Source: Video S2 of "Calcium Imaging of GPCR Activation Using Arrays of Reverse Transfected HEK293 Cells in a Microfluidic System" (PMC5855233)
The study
The authors print spots of plasmid DNA on poly-lysine-coated glass, treat them with a lipid transfection reagent (Effectene) and seed human HEK293H cells on top, so that cells can take up DNA from the surface (reverse transfection). They develop such arrays for screening receptors in a flow cell.

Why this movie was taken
It follows reporter protein expression over time in single cells and in a whole spot. The printed spot (nominally about 200 µm square) carries a plasmid encoding RFP under a CMV promoter. Grey is bright field, showing all cells; red is RFP fluorescence, reporting expression of the plasmid. Single-panel overlay, spinning disk confocal microscope, 10× objective, 37 °C and 5% CO2. Imaging began directly after seeding, one image every 30 min for 33 h; the clock is printed in the frames. There is no scale bar in the frames.

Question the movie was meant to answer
When and where do cells express RFP, how does its intensity change over time in individual cells and across the spot, and how do the cells themselves behave meanwhile?

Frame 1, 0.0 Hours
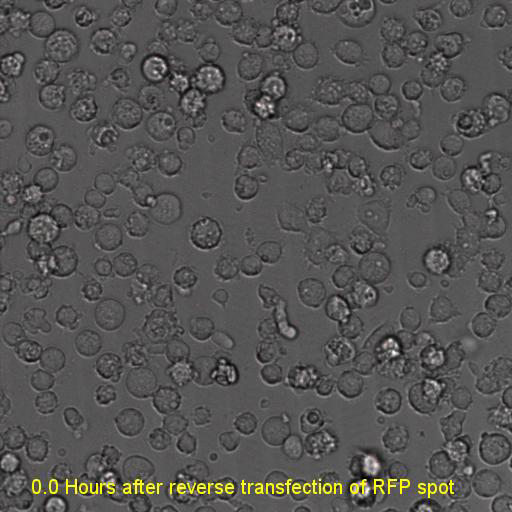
HEK293H cells have just settled on poly-lysine glass carrying a printed patch of lipid-complexed plasmid. A cell that lands on the patch can take up complexes through its underside, mostly by endocytosis. Some DNA must then escape the endosomes and reach the nucleus, often helped by nuclear envelope breakdown at mitosis. There the CMV promoter drives transcription, and the RFP made must fold and mature its chromophore before it fluoresces. RFP signal therefore reports the end of a long chain, and the movie asks which cells complete it, when, and how far their output differs.

At time zero the cells are still in their suspension shape. Most are round and separate or in small clumps, many have knobbly, blebbed surfaces, and only a few look flatter, with a nucleus and nucleolus visible, suggesting that spreading has begun. Bright, granular bodies are probably dead or damaged cells and debris from harvesting. No cell shows convincing RFP, as expected before there has been time for expression; the faint specks on a few granular bodies are more likely autofluorescence. Nothing yet reveals where the printed spot lies, since cells cover the glass both on and off it.

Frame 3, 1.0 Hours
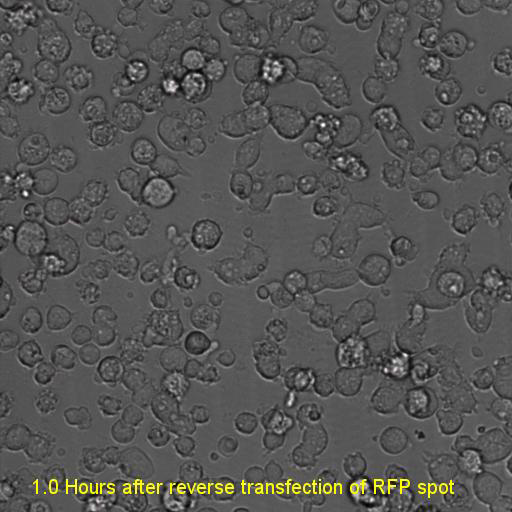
The cells are moving from passive settling to active attachment. Within an hour, several round cells have been replaced by flattened, elongated or pointed ones, mostly in the middle and right of the field, and some now show thin, broad margins against the glass. Actin-driven protrusion and new adhesions probably pull the cells flat after their charge-based capture by poly-lysine. Neighbours also meet and stay in contact, forming short chains and clusters, probably through cadherins, as HEK293 cells do in other cultures. Spreading is uneven: many cells, especially on the left, remain round or blebbed. That could reflect differences in recovery from harvesting or in the local surface, but it is too early to read it as the edge of the spot.

Spreading enlarges the underside that can meet DNA complexes, though uptake itself is invisible here. RFP is still absent, and the faint specks on granular bodies have gone, which fits debris or autofluorescence rather than expression. Some of those bodies have shifted or sit on other cells, so they are probably poorly anchored.

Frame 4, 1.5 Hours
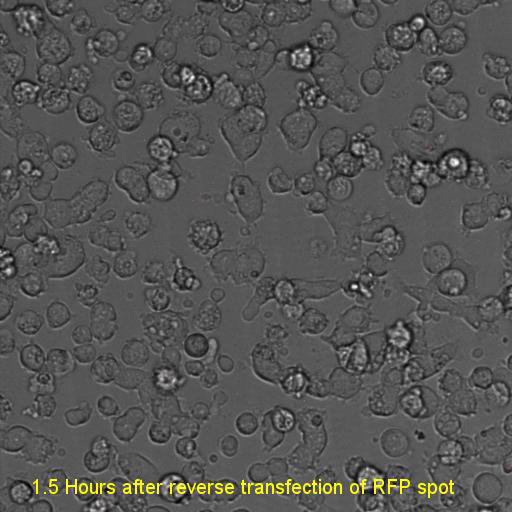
Spreading is becoming more forceful as the attached cells thin out and begin to pull on their adhesions. In the middle and right of the field, several cells are now so thin that they are barely visible in bright field, and others have pointed ends or long, straight edges. Such taut outlines probably reflect actomyosin tension between a few anchored points, while actin polymerisation pushes the margins outward between them. Many cells on the left are still round or blebbed, though some there have elongated or flattened too, so the difference looks like one of timing rather than a sharp boundary.

Round cells and granular bodies have shifted and regrouped, some resting against spread cells, which suggests that many are still loosely held. A trace of red signal lies over one very thin cell in the upper right. It is patchy rather than filling the cytoplasm, and 1.5 hours is very early for mature RFP, so autofluorescent debris or noise is likelier than expression.

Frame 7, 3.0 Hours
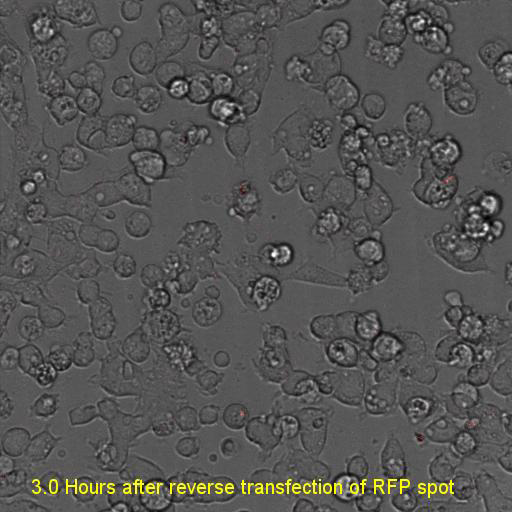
The left side, where most cells were round at 1.5 hours, has caught up: cells there now form broad, thin, angular sheets and touching chains. This supports delayed attachment rather than a spot edge as the reason for the earlier difference. Spreading is not one-way, though. On the right, a stretched cell visible until 2 hours has lost its thin extensions by 2.5 hours, and rounder, clumped cells occupy that area. Its young adhesions probably gave way to contraction, while a tapering cell nearby has kept its shape.

Small red patches are now more numerous, and one in a cell cluster on the right has persisted since 2 hours and become more distinct. It may continue the trace seen at 1.5 hours, which makes my noise explanation less likely. Yet the signal is confined rather than spread through cytoplasm, and similar signal marks granular bodies and a dark debris particle. Autofluorescence remains likelier than RFP for most, though very early expression cannot be excluded. No spot-shaped pattern has emerged.

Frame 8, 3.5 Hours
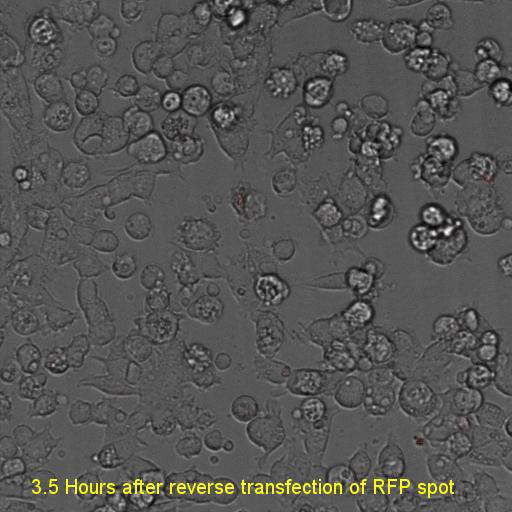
Attachment is still being remodelled, with gains in spreading offset by contraction elsewhere. On the right, a flat cell with a trailing tip at 3.0 hours appears to have drawn in its extension and rounded beneath the granular bodies resting on it. Just above, a broad, thin cell has taken up glass that was mostly bare. It probably spread from the neighbouring cluster, but 30-minute steps leave its origin uncertain. The tapering cell I said had kept its shape is now shorter. Probably, new adhesions hold in some cells but yield to actomyosin tension in others. Nearby blebbed cells have gathered into one tighter clump, as weakly anchored cells can when they stick better to each other than to glass.

RFP expression is still not convincing. The speck in one round cell has vanished, while signal persists in the central granular body and dark debris. On the right it stays with a granular, blebbed cell and does not fill the flat cell beside it, which favours autofluorescence.

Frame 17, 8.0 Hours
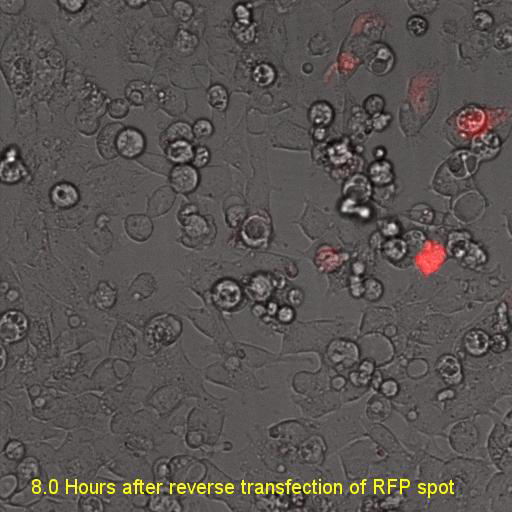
RFP expression has begun, and it starts unevenly. In the right-hand clump a round cell, probably the one that drew in beneath granular bodies at 3.5 hours, goes from undetectable then to a clear signal at 4.0, is already strong by 4.5 and fills its whole body by 8.0. Such a fast rise argues for ongoing synthesis rather than autofluorescence. In HeLa and U2OS cells, plasmid delivered with a transfection reagent gave RFP only after mitosis, mostly 2-5 hours after the chromosomes separated [PMC8776997]. If HEK293H cells behave alike, this one divided around the time of seeding, though no division was seen. A blebbed cell nearby turns on at about the same time but stays dim, and a granular cell in the upper right is faintly lit at 4.5-5.0. From about 6 hours, spread cells in the upper right show faint, diffuse RFP, and another cell near the right edge is bright from 6.5. Differences in plasmid dose, nuclear entry or cell health could explain this range. The display background is raised from 4.5 to about 7 hours, so faint cells are easier to see from then on.

All convincing expressers lie in the right half, mostly its upper part, while flat cells elsewhere stay dark. This may hint at the spot's position, but they are too few to outline it. Spreading has meanwhile produced a thin, nearly continuous layer in the lower field, with round cells on top.

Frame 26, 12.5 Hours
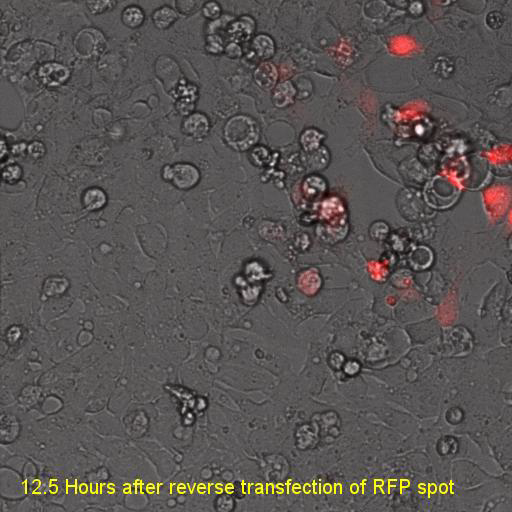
RFP expression is spreading to more cells, but the earliest strong expresser appears to be dying. By 9.0 hours the bright round cell in the right-hand clump has broken into lobes, and by 10.0 it has lost about half its total signal. By 12.5 it is a small cluster of bright fragments, after a smooth RFP-filled bead lay beside it at 12.0. This looks like apoptotic fragmentation, perhaps from stress caused by a heavy dose of lipid complex or of RFP, though no death marker confirms it. Its intensity was therefore not a sign of health, and rounding may have exaggerated it by concentrating RFP.

Attached cells show a more sustained pattern. One near the right edge, faint at 9.5 hours, is about two and a half times brighter by 12.0. A tapering cell below the clump about doubles between 10.0 and 12.0, and another in the upper right gains about 40% from 11.0. All expressers, dead fragments included, then jump about twofold together at 12.5, so that last step probably comes from imaging rather than synthesis. The thin upper-right expresser stays dim, perhaps because few plasmids reached its nucleus. The left and lower layers remain dark, strengthening the case that the spot lies at the upper right and may extend beyond the field.

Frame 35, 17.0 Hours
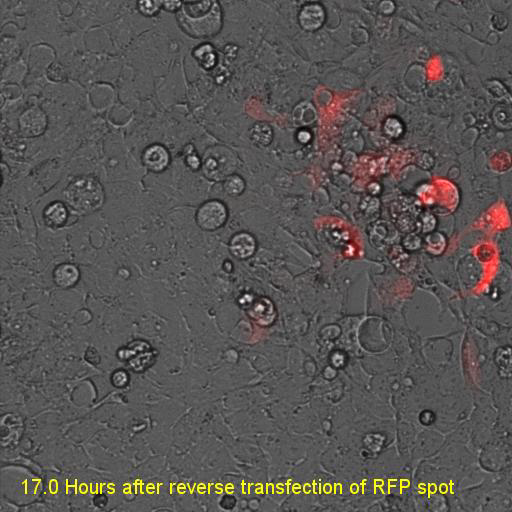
RFP expression is now carried mostly by attached, living-looking cells, and their brightness depends on shape as well as synthesis. The compact, debris-laden expresser in the upper right spreads from about 14.0 hours into a broad, granular cell that looks dimmer. The whole field also dims at 13.5 and at 14.5-15.0 hours, but this cell loses signal relative to the others too, so its RFP is probably thinner in depth, or partly lost. A faint neighbour to its left gains a clear, cytoplasm-filling signal by 16-17 hours, which fits continued accumulation. The two strong cells at the right edge stay bright throughout.

The fragments of the earliest expresser fade after 13.0 hours and are no longer recognisable by 15.0, supporting its death. Another bright cell wraps around a large clear compartment at 14.0 hours, then becomes a rounded, unevenly filled body; this swelling may mark stress.

Expressers also move: the dimmer round one in the middle shifts away from the main group. Migration therefore blurs the spot's edge, yet most expressers remain at centre-right and upper right, while the left layer stays dark.

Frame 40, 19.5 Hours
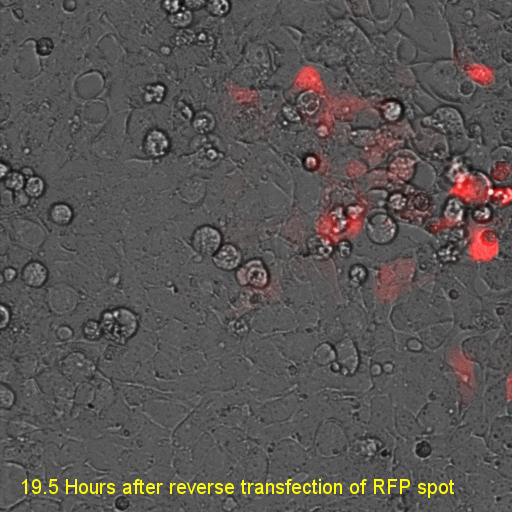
RFP-expressing cells are now following two courses: some accumulate reporter while attached, while some of the brightest are breaking down. Of the two strong cells at the right edge, the upper one contracts at 17.5 hours, becomes lobed by 18.0 and is a string of bright fragments by 19.0, resembling the earliest expresser's probable apoptosis. The lower one rounds but remains whole. The swollen cell holds its clear compartment and dense RFP-filled body until about 19.0, then looks collapsed and irregular at 19.5, which strengthens the stress reading. Heavy lipid-DNA uptake could cause both high expression and damage, but dark cells also look blebbed, so this link is only a guess.

Below the clump, a dim flat cell brightens gradually across its cytoplasm, fitting continued synthesis. The tapering cell farther down shortens at 17.5-18.0, then re-extends without dividing visibly. In the upper group, one spread cell gathers into a compact, brighter body, so part of its gain is probably concentration. The left layer still lacks RFP.

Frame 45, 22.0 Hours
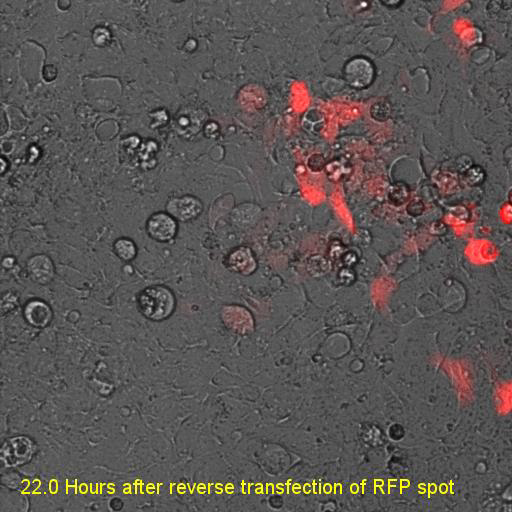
RFP-expressing cells are becoming more numerous and mobile, so the expression pattern now reflects cell movement as well as plasmid delivery. The upper spread expresser brightens steadily without obvious contraction, which fits continued synthesis and chromophore maturation. In the middle of the group, a bright cell is compact and polygonal at 20.0 hours; two bodies occupy its place by 20.5-21.0 and become elongated cells by 22.0. Division is plausible, but a dimmer neighbour was already touching it, so brightening and separation of two cells is equally possible. Below the clump, the dim flat patch likewise resolves into two bodies that draw apart, with no clear mitotic rounding.

Two faint spread cells toward the left round up, the upper into a smooth disc by 21.0 hours and the lower from 21.5. The upper one's RFP hardly changes as it does so, so this is a change of shape rather than new expression, and could be mitotic entry. At the right edge, a wide clear ring still stands beside the swollen cell at 20.5-21.0, so I called its collapse too early. Its RFP-filled part meanwhile becomes small and irregular, and hard to tell from the fragments of its broken neighbour, so the bright remnant left at the edge by 22.0 could be either. The left layer remains dark.

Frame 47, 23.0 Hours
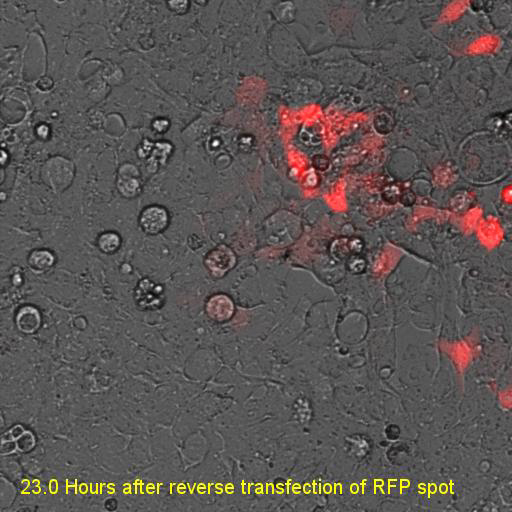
RFP-positive cells are mainly reshaping this hour, so local brightness says as much about spreading and contraction as about synthesis. The compact bright cell at the top of the main group flattens by 22.5 hours. By 23.0 it forms an arc around a vacuolated neighbour, its signal merging with the spread expresser beside it. Nearby, the tapering cell draws in its tip to become a short wedge, while the cell it separated from shifts away. In the lower right, a fan-shaped cell gathers into a brighter, pointed body, so some of its gain is probably concentration. To the left, the faint cell that rounded at 21.0 is replaced at 22.5 by two flatter, similarly dim bodies. Coming after at least an hour as a smooth disc, this fits a division that shared its RFP, though a flat neighbour appearing beside it cannot be excluded. The lower left cell is now a smooth sphere.

Death is not confined to expressers. On the left, a large dark vacuolated cell is whole at 22.5 and a shrunken, granular cluster at 23.0, resembling apoptosis, which weakens high RFP as the sole cause of damage. At the right, a thin-walled balloon stands by 22.5 about where the swollen cell's clear ring was at 21.0; it may be the same failing expresser, so it is not independent evidence. The left layer remains dark.

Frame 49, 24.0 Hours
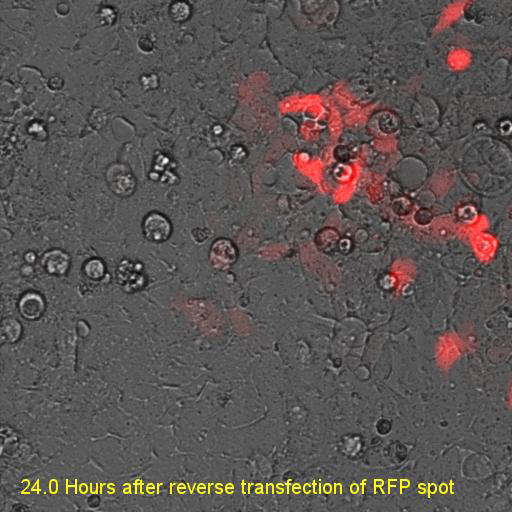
The RFP-positive cells are still cycling between contraction and spreading, and one rounding episode now ends in a probable division. The lower of the faint left-hand cells, a smooth sphere at 23.0 hours, becomes two joined, equally dim lobes at 23.5 and lies flat at 24.0. Its total RFP stays within about a tenth throughout, as expected if two daughters share the parent's protein and then thin it by spreading. One cell reopening unevenly cannot be excluded, and the flat patch beside it is a separate neighbour already there at 23.0. A granular cell above stays round. A granular expresser near the balloon likewise flattens and dims while its total signal holds, so its RFP is spread thinner rather than lost.

Others contract: the lower bright cell at the upper right shortens, then becomes a smooth sphere by 24.0. This could be mitotic entry, detachment or early death; no fragmentation is visible yet. The fan-shaped cell also loses its tails. The taut edges below the group disappear, suggesting that tension was released or gaps closed. The bright remnant at the right edge leaves the field, so its fate is unknown. The left layer remains dark.

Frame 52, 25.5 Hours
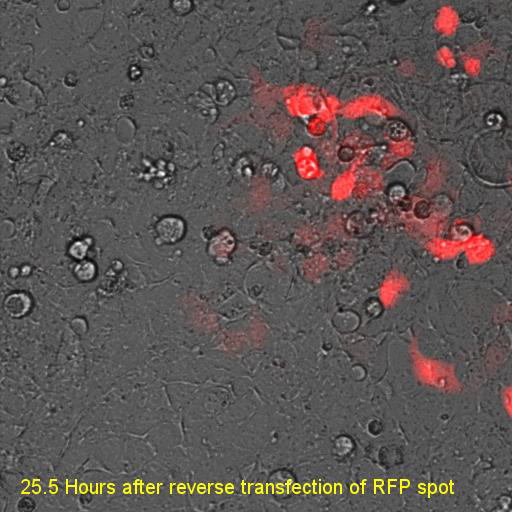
RFP-positive cells keep remodelling, and cells in similar shapes now take different courses. The smooth sphere at the upper right becomes angular and granular by 25.0 hours, then is replaced at 25.5 by two small bright bodies. Division is possible, but the lobed left body and bright debris nearby also fit apoptotic fragmentation; whether they flatten again would help decide. The elongated expresser above it contracts into a compact oval.

In contrast, the fan-shaped cell recovers: it spreads from 25.0 hours and draws out a long tail by 25.5 as its body shifts. Its adhesions and contractile machinery evidently still work, so its earlier loss of tails was reversible.

In the main group, the dim upper sheet narrows into a bright crescent, probably through concentration as well as continued synthesis. Of two neighbouring bright cells, one shortens into a lobed block while the other becomes a teardrop with a thin process. Faint, flat expressers below remain weak, consistent with low plasmid delivery, and the left layer stays dark.

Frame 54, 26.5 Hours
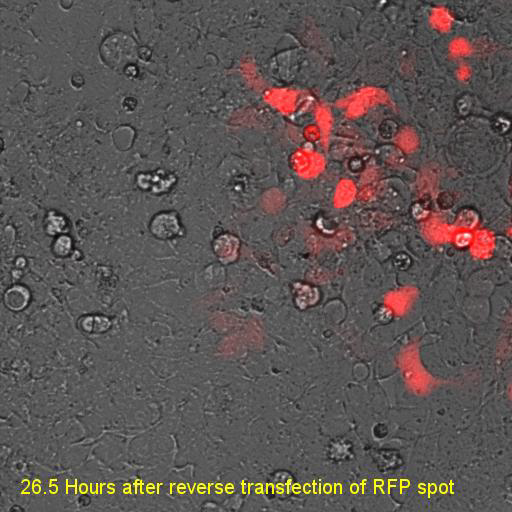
RFP-expressing cells are partly disentangling, while rounding elsewhere shows that one shape can have several causes. At the top of the main group, the merged signal around the vacuolated cell resolves by 26.5 hours into a bright body on one side and a tapering cell on the other, supporting two overlapping expressers. Below, the teardrop withdraws its process to become a smooth oval. The fan-shaped cell shortens its upper tail and extends another to the right, suggesting repolarisation of its cytoskeleton. On the right, a compact bright body appears at the field's edge at 26.0, and a similar one lies on the bright pair by 26.5, so contacts also form.

Two dim expressers become smooth and round, possibly entering mitosis, whereas another near the centre rounds with a blebbed surface, more like stress. The two bodies at the upper right elongate at 26.0, then round unequally without flattening; this mildly favours fragmentation over division.

On the dark left, an oval cell with a straight midline stands out at 26.5 where only flat layer was visible at 26.0. It is probably dividing, the midline being a metaphase plate or a new boundary between daughters, though a loose cell drifting in is possible. A dark cell below the group turns spiky, suggesting death outside the expressers too.

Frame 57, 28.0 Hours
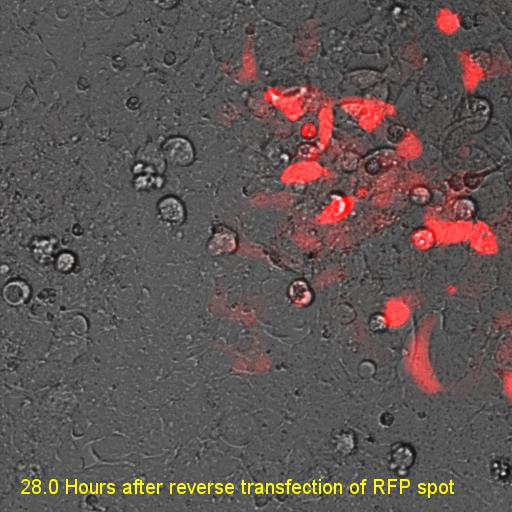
RFP-expressing cells are regaining spread shapes, showing that much of the recent rounding was reversible or ended in division. At the upper right, the two small bodies form one elongated mass by 27.0 hours and a flat, triangular shape by 28.0; this weakens my fragmentation reading, although one reshaped cell and two touching daughters remain possible. The dim round cell left of the main group, smooth at 26.5-27.0, opens by 27.5 into two small lobes that lie side by side, equally dim, at 28.0. Rounding first and then a symmetrical split make this a good division candidate. The other loosens into a pear shape without dividing visibly. The bright granular cell spreads into a lens, so its adhesions probably still work.

The fan-shaped cell narrows into a long crescent with a smooth inner edge, suggesting cytoskeletal tension between two anchored ends. In contrast, the balloon crumples by 27.5, supporting a failing cell. On the dark left, the oval cell is gone by 27.0. Its daughters may have flattened into the layer, but I cannot trace them, so drifting off remains possible. Cells there still lack RFP, consistent with lying outside the spot.

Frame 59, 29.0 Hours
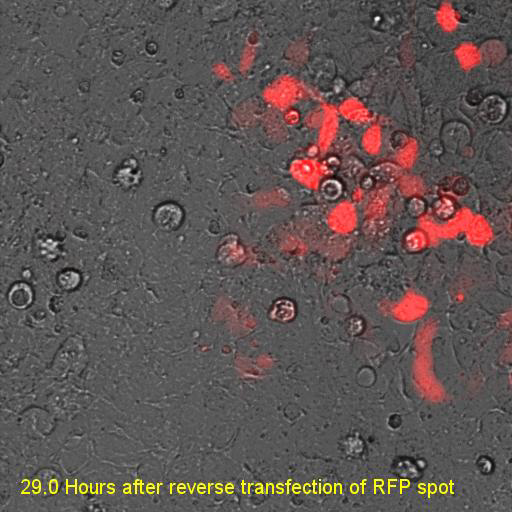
RFP-expressing cells are mostly drawing in and coming apart, which shows that some large bright shapes contain more than one unit. In the main group, the triangular expresser becomes two joined lobes by 28.5 hours and two separate, similarly bright bodies by 29.0. Equal brightness fits daughters sharing cytoplasmic RFP, but no mitotic rounding preceded this, so two overlapping cells pulling apart is at least as likely. A dimmer V-shaped expresser to the upper left also resolves into two pieces.

Below, one bright cell rounds smoothly, whereas its neighbour turns blocky, with fragments and a clear ring-like body beside it, suggesting stress.

At the upper right, the triangle retracts into a compact bright cell beside a dim round one; such unequal RFP argues against recent sister cells. The crumpled balloon is no longer recognisable by 28.5, which supports its failure. The ring-like cells nearby at 29.0 are only about half its width, so they are probably other cells. The left layer remains dark.

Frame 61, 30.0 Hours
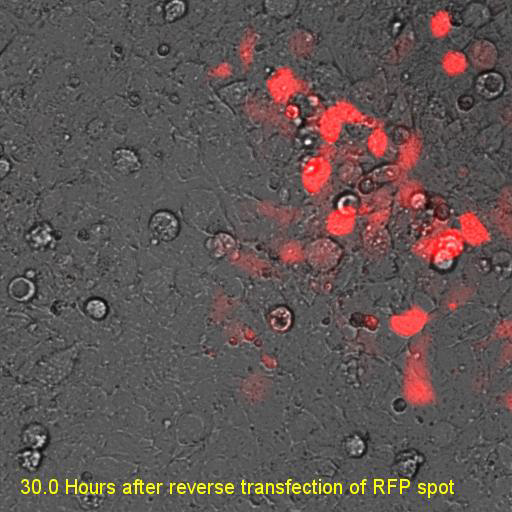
RFP-expressing cells continue to make and break contacts, so apparent splitting or merging is a poor guide to cell number. In the main group, two bright bodies that were separate at 29.0 hours meet by 29.5 and form an arch by 30.0, which fits motile neighbours touching or overlapping. On the right, the long bright mass instead parts into an angular cell and a compact one beneath round, ring-like bodies. Neither change shows mitotic rounding first.

The blocky cell I read as stressed becomes a teardrop, then a smooth oval as the small bodies beside it move away, so that reading was probably wrong. The crescent shortens into a wedge, probably by withdrawing its upper end. A dim, granular expresser in the centre rounds up, compatible with mitotic entry or detachment.

Among the faint lower-left expressers, small bright bodies become more distinct, possibly fragments of dying cells. The left layer remains dark.

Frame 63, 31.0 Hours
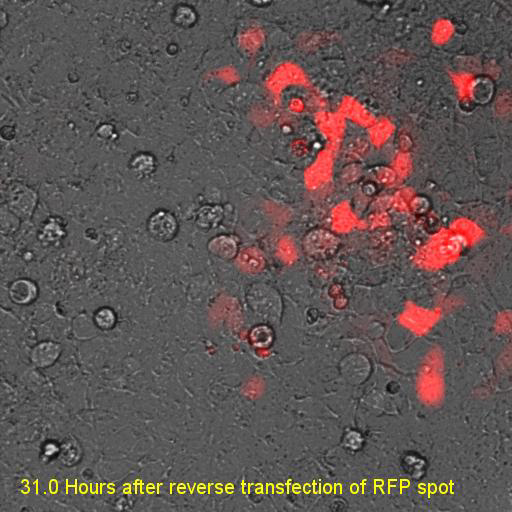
RFP-expressing cells are mostly re-spreading and renewing contacts, which shows that several compact shapes were reversible. In the main group, the two smooth, bright cells below the arch turn angular: one lengthens upward until it meets the arch's left arm by 31.0 hours, and the other sends a short process sideways. Their adhesions and actin machinery evidently still work, so neither was dying. The oval beside the arch also becomes angular, leaving a chain of touching or overlapping cells. At the upper right, a compact expresser pulls into a triangle against a ring-like body, and the parted pair on the right meets again. RFP output itself shows no clear jump.

Rounding continues elsewhere. The dim central expresser stays round but grows more granular without dividing, which slightly weakens my mitosis reading. A dim flat expresser to its left rounds up, as does a dark cell at the lower left, perhaps entering mitosis or losing adhesion. The left layer still lacks RFP.

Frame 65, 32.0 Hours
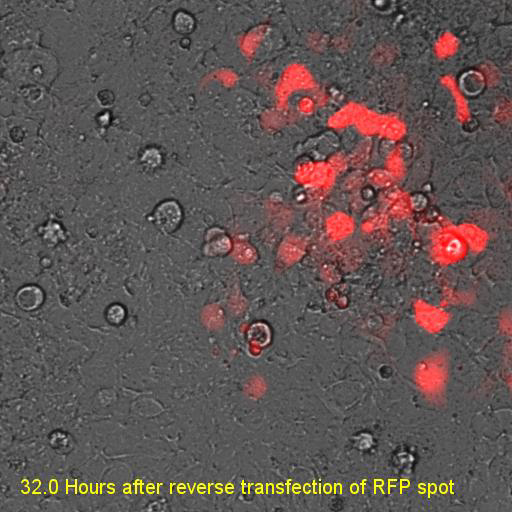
The RFP-expressing cells are again swapping contacts and shapes, with no clear jump in reporter output. In the main group, the link between the arch and the cell below breaks by 31.5 hours. The arch's cells then draw into a compact bar, while the lower cell rounds and becomes lobed and granular by 32.0, which could be tension-driven contraction or early stress. The cell with the sideways process withdraws it and rounds. At the upper right, the triangle narrows into a taut strip, and one of the paired cells on the right becomes round.

Other cells settle back. The dim central expresser loses its round outline and seems to merge into the flat layer without recognisable daughters, and a dim cell to its left becomes pointed. The round dark cell at the lower left vanishes by 31.5, probably by re-spreading or detaching. A faint flat expresser resolves into two bodies, from division or overlapping neighbours. The left layer remains dark.

